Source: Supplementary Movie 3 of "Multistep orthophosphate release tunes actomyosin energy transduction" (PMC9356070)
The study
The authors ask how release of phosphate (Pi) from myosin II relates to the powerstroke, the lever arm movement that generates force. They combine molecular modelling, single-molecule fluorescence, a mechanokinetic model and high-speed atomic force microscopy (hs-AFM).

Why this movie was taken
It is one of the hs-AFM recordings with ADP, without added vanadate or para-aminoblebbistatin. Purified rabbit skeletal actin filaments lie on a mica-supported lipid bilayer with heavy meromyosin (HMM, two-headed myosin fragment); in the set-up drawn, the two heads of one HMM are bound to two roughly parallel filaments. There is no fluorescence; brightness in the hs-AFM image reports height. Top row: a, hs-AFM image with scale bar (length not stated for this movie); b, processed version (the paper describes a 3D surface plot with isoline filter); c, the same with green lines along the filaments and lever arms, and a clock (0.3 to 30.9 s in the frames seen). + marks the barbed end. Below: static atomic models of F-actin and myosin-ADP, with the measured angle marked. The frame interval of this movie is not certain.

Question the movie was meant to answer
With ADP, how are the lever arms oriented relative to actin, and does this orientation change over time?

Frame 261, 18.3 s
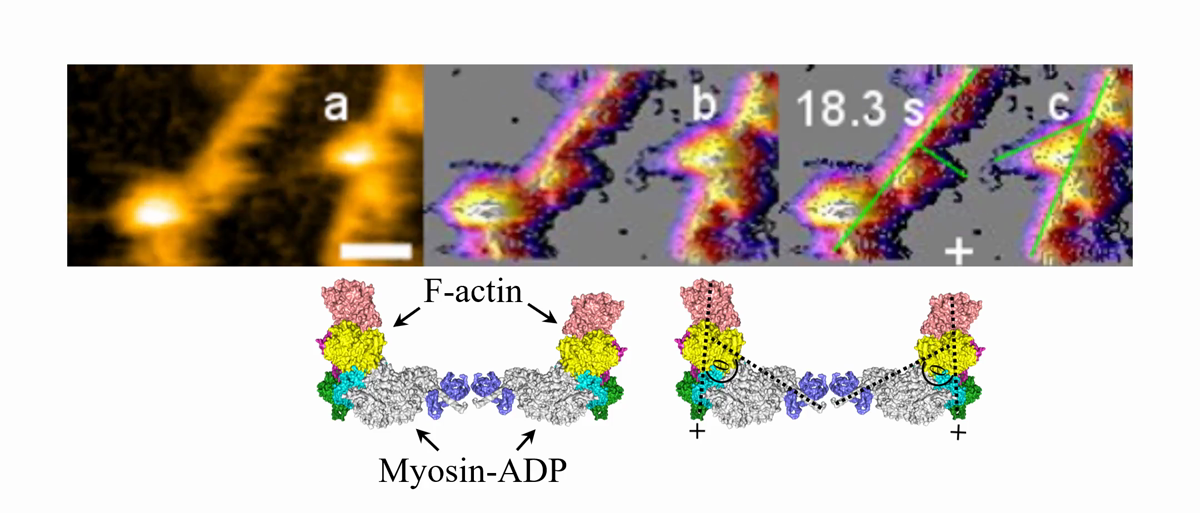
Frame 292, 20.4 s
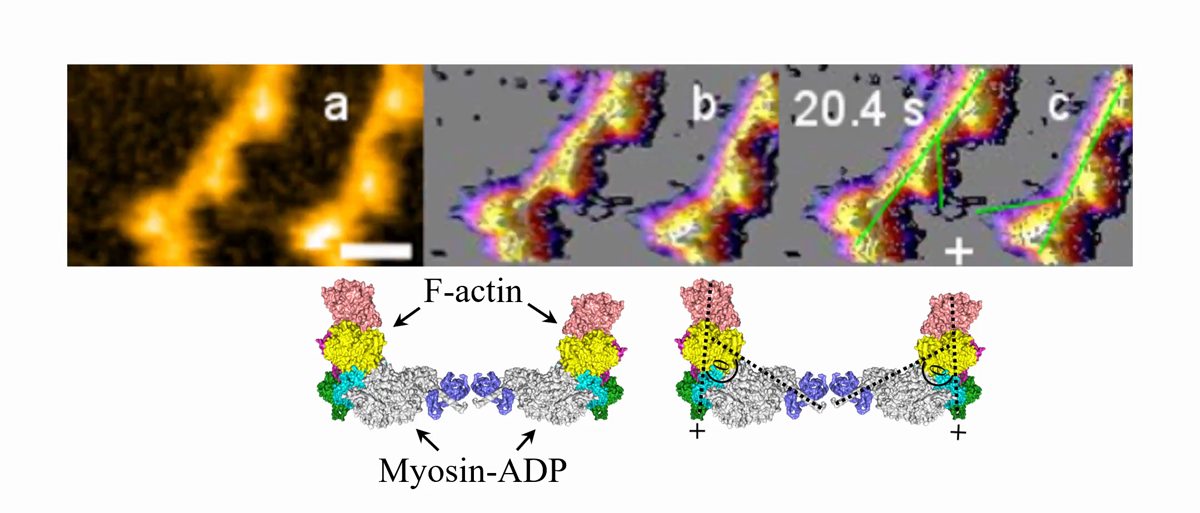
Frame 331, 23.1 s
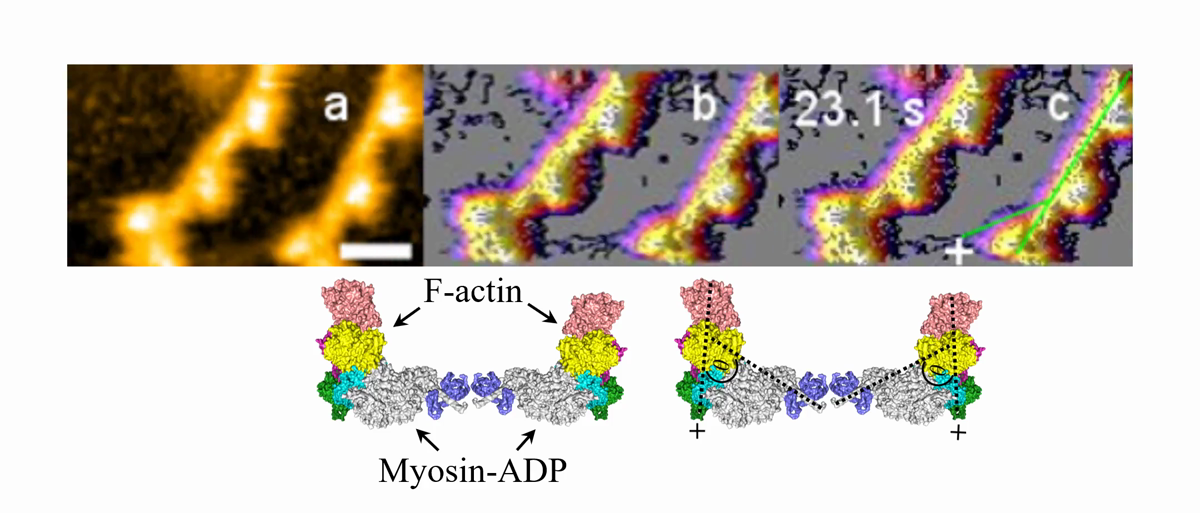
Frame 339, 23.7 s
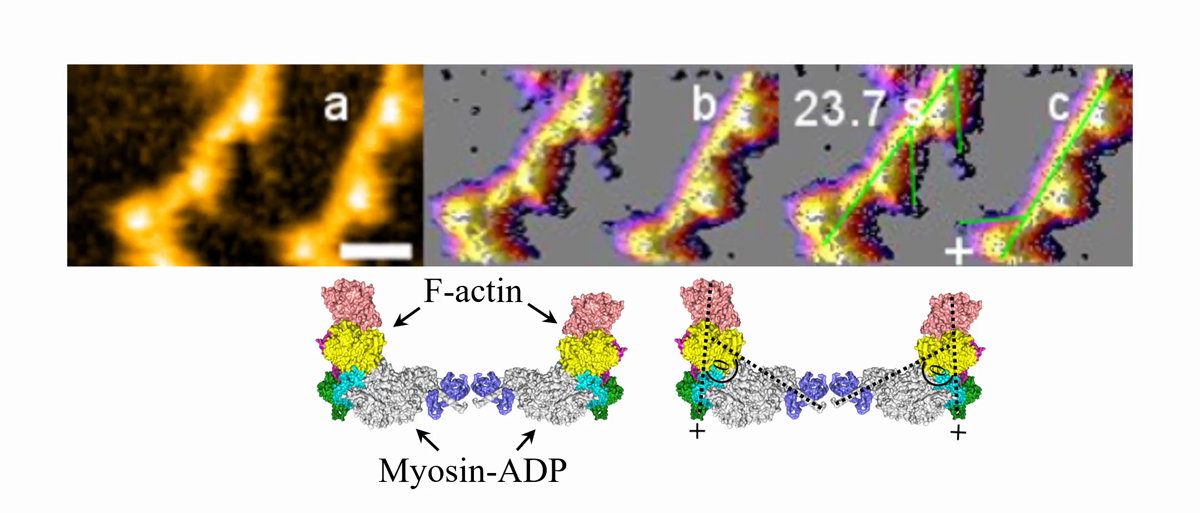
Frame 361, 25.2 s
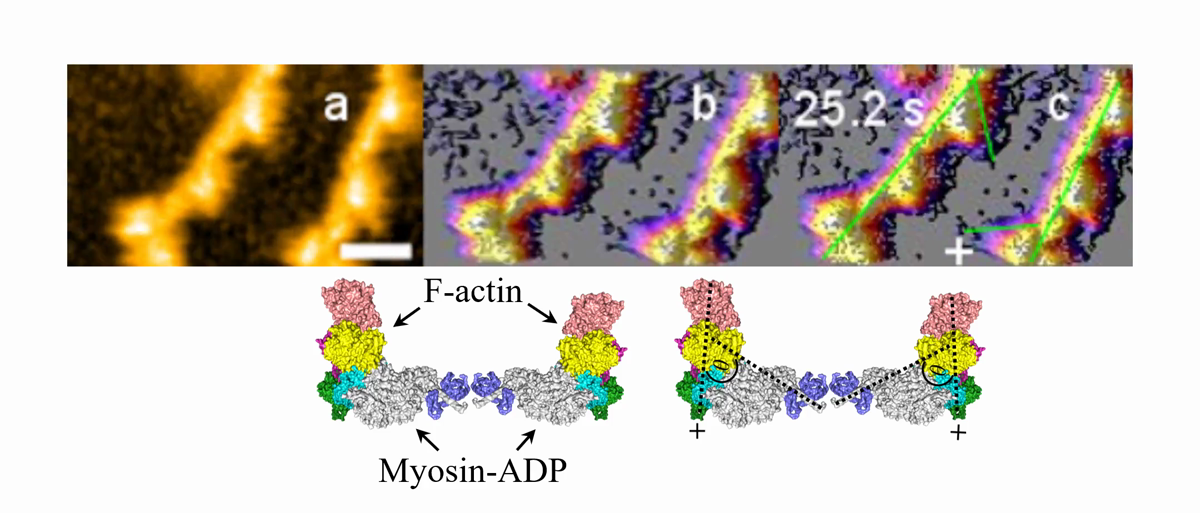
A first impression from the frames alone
Abrupt rearrangement of bound heads within one clock step (20.1 to 20.4 s). Seen: within one 0.3 s clock step, the pointed half of the left filament goes from nearly bare to carrying tall lobes. The right filament's lobes lie about one lobe spacing farther toward the barbed end, and the left filament's tall barbed-side body becomes much less dominant. The new layout then persists. Outlines also look crisper afterwards. Inference: either recording time or tip state changed here, or one filament slid a discrete distance relative to the other with rapid HMM rebinding. A jump by a repeat of the binding lattice would be mechanically interesting, but a splice or tip change is at least as likely. Established: ADP alone should not power sliding, and myosin moves actin with its pointed end leading, so barbed-ward displacement would be passive.

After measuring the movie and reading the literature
Abrupt rearrangement of myosin lobes on actin
In one 0.3-second step of one atomic force movie, one myosin-sized lobe disappears from the right actin filament, one appears about 36 nm further along it, and lobes return at old sites on the left filament; whether heads rebound, the right filament slipped, the tip changed or frames are missing cannot be settled from the video.

What cannot be tested comes first: raw time stamps are unavailable, tip state is unknown, and no HMM can be identified across the step. The one test that could separate rebinding from sliding ended in a tie.

Two roughly parallel actin filaments carry HMM lobes with 10 µM ADP. At clock 20.1 to 20.4 s the picture changes in one recorded frame, the largest of 102 single-frame changes. It is not the only discontinuity: in block comparison the boundaries at 90-92 are lower still.

Seen: the left filament did not shift by more than 3 px, about 3 nm, and a diffuse substrate disc stays within 2-3 px. A stage move of 35 nm is therefore excluded. The left filament's pointed-half lobes appear suddenly, but at sites already occupied in frames 10-28 once drift is removed (NCC 0.96). Bare actin also reads about 30% higher and scan-line streaks weaken, so imaging or display changed at the same step.

On the right filament, one of three lobes is lost and one appears about 36 nm towards the barbed end; two lobes are at their old places. Two accounts fit. With filaments stationary and the lost and gained lobes masked, the correlation is 0.956. If the right filament slid 35 nm, it is 0.967. In single-frame pairs the slide is slightly better in 21 of 36, and half-pitch alias in undisturbed blocks reaches only 0.43 to 0.72. Periodicity alone therefore does not dismiss the slide. I favour stationary filaments at about 62%, on economy rather than on the correlation: the slip would have to equal the actin repeat, with a new lobe entering in register, and moving barbed end first is not myosin-driven. Sliding keeps about 22%.

Whether the changes happened within 0.3 s is open. Movie 2 changes scene under a continuous clock, and the authors declare a manual stage move in Movie 11. Drift at this step is no larger than elsewhere, which speaks against a long gap.

The half-pitch event recurs in none of three other movies; one lobe relocates about 26 nm in Movie 10 panel 2.

The paper does not describe the step. Its two-filament design is meant to follow one molecule, yet panel c tracing passes from the old right lobe to the new one, so identity is not assured here. Movie 3 is not listed for Fig. 6, though angles from 3.3 fps ADP data are plotted in Supplementary Fig. 16.

The nearest known behaviour is myosin V foot stomp. A half-pitch move of one HMM head has about 9% probability.

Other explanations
(1) The right filament slid about 35 nm along its axis. For: NCC 0.967 at (34,-16); alias controls 0.43-0.72; 21 of 36 frame pairs favour it. Against: slip must equal the lattice repeat, a new lobe must enter in register at the top, and the direction is barbed-end leading, which myosin does not drive; masked no-shift fit is 0.956-0.957. About 22%.
(2) Stage offset or a different field. For: a declared manual stage move in Movie 11. Against: disc, left kink and left body stay within 3 px. Under 5%.
(3) Omitted frames, same field. For: several changes coincide; Movie 2 changes scene under a continuous clock. Against: drift offset at the step is only 3 px left and 0 px down on the right, against up to 3 px elsewhere, so a long gap with drift is not indicated. About 40%; overlaps with the best reading and with rival 1.
(4) Tip, feedback or display change alone. For: bare filament gains about 30%, streaks weaken, left lobes return at old sites. Against: gain cannot remove the lobe at (36,131) and create one at (71,110). About 10% alone, about 50% as contributor.
(5) The same HMM moved one head a half-pitch while its partner held. For: left partner site persists; panel c draws lever arms at the old and then the new right lobe. Against: identity untested, other changes coincide, slide not excluded. About 9%; a sub-case of the best reading.

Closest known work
PMC4256461 (opened, passages): HS-AFM review of myosin V. In the two-headed bound state a leading head briefly dissociates and reassociates on the same filament ('foot stomp'), the detached head carrying ADP; trailing-head shifts are about 5 nm. Same: a bound head detaches and rebinds while the molecule stays. Different: myosin V, ATP present, one filament, no 36 nm relocation in the stomp.
PMC9356070 (source, opened): head relocation mentioned as a possibility only.
Not opened, search hits only: PMC6881340 (human myosin II heads on DNA origami), PMC3601099 (myosin VI backward steps), PMC5647391 (myosin V model with ATP-independent stepping under load).
Left as new: only the single lobe relocation by about one actin half-pitch between two filaments with skeletal HMM and ADP, seen once and not proven to be one molecule. Searches: checks.

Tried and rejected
Raw source of Movie 3 sought in Movie 10: best correlation 0.75, non-specific. Rigid field shift rejected by the left filament and substrate disc. Positive control: an imposed (14,-6) px shift of both filaments was recovered within 2 px at NCC 0.97-0.99. Rebinding against slide by frame pairs: tie, 21 of 36 for slide, so my first report's 12% for sliding was too low. Alias controls argue against dismissing the slide as mere periodicity. Left filament width did not change (19.7 to 19.5 nm), against a simple sharpening of the tip. The matching clock time in Movie 10 panel 2 suggested a shared file boundary: block correlation there 0.888, panels 1 and 3 show nothing. Movie 11 panels 1-4 were block-correlated; low values in panels 1 and 3 come with changed views, so no relocation count was possible.

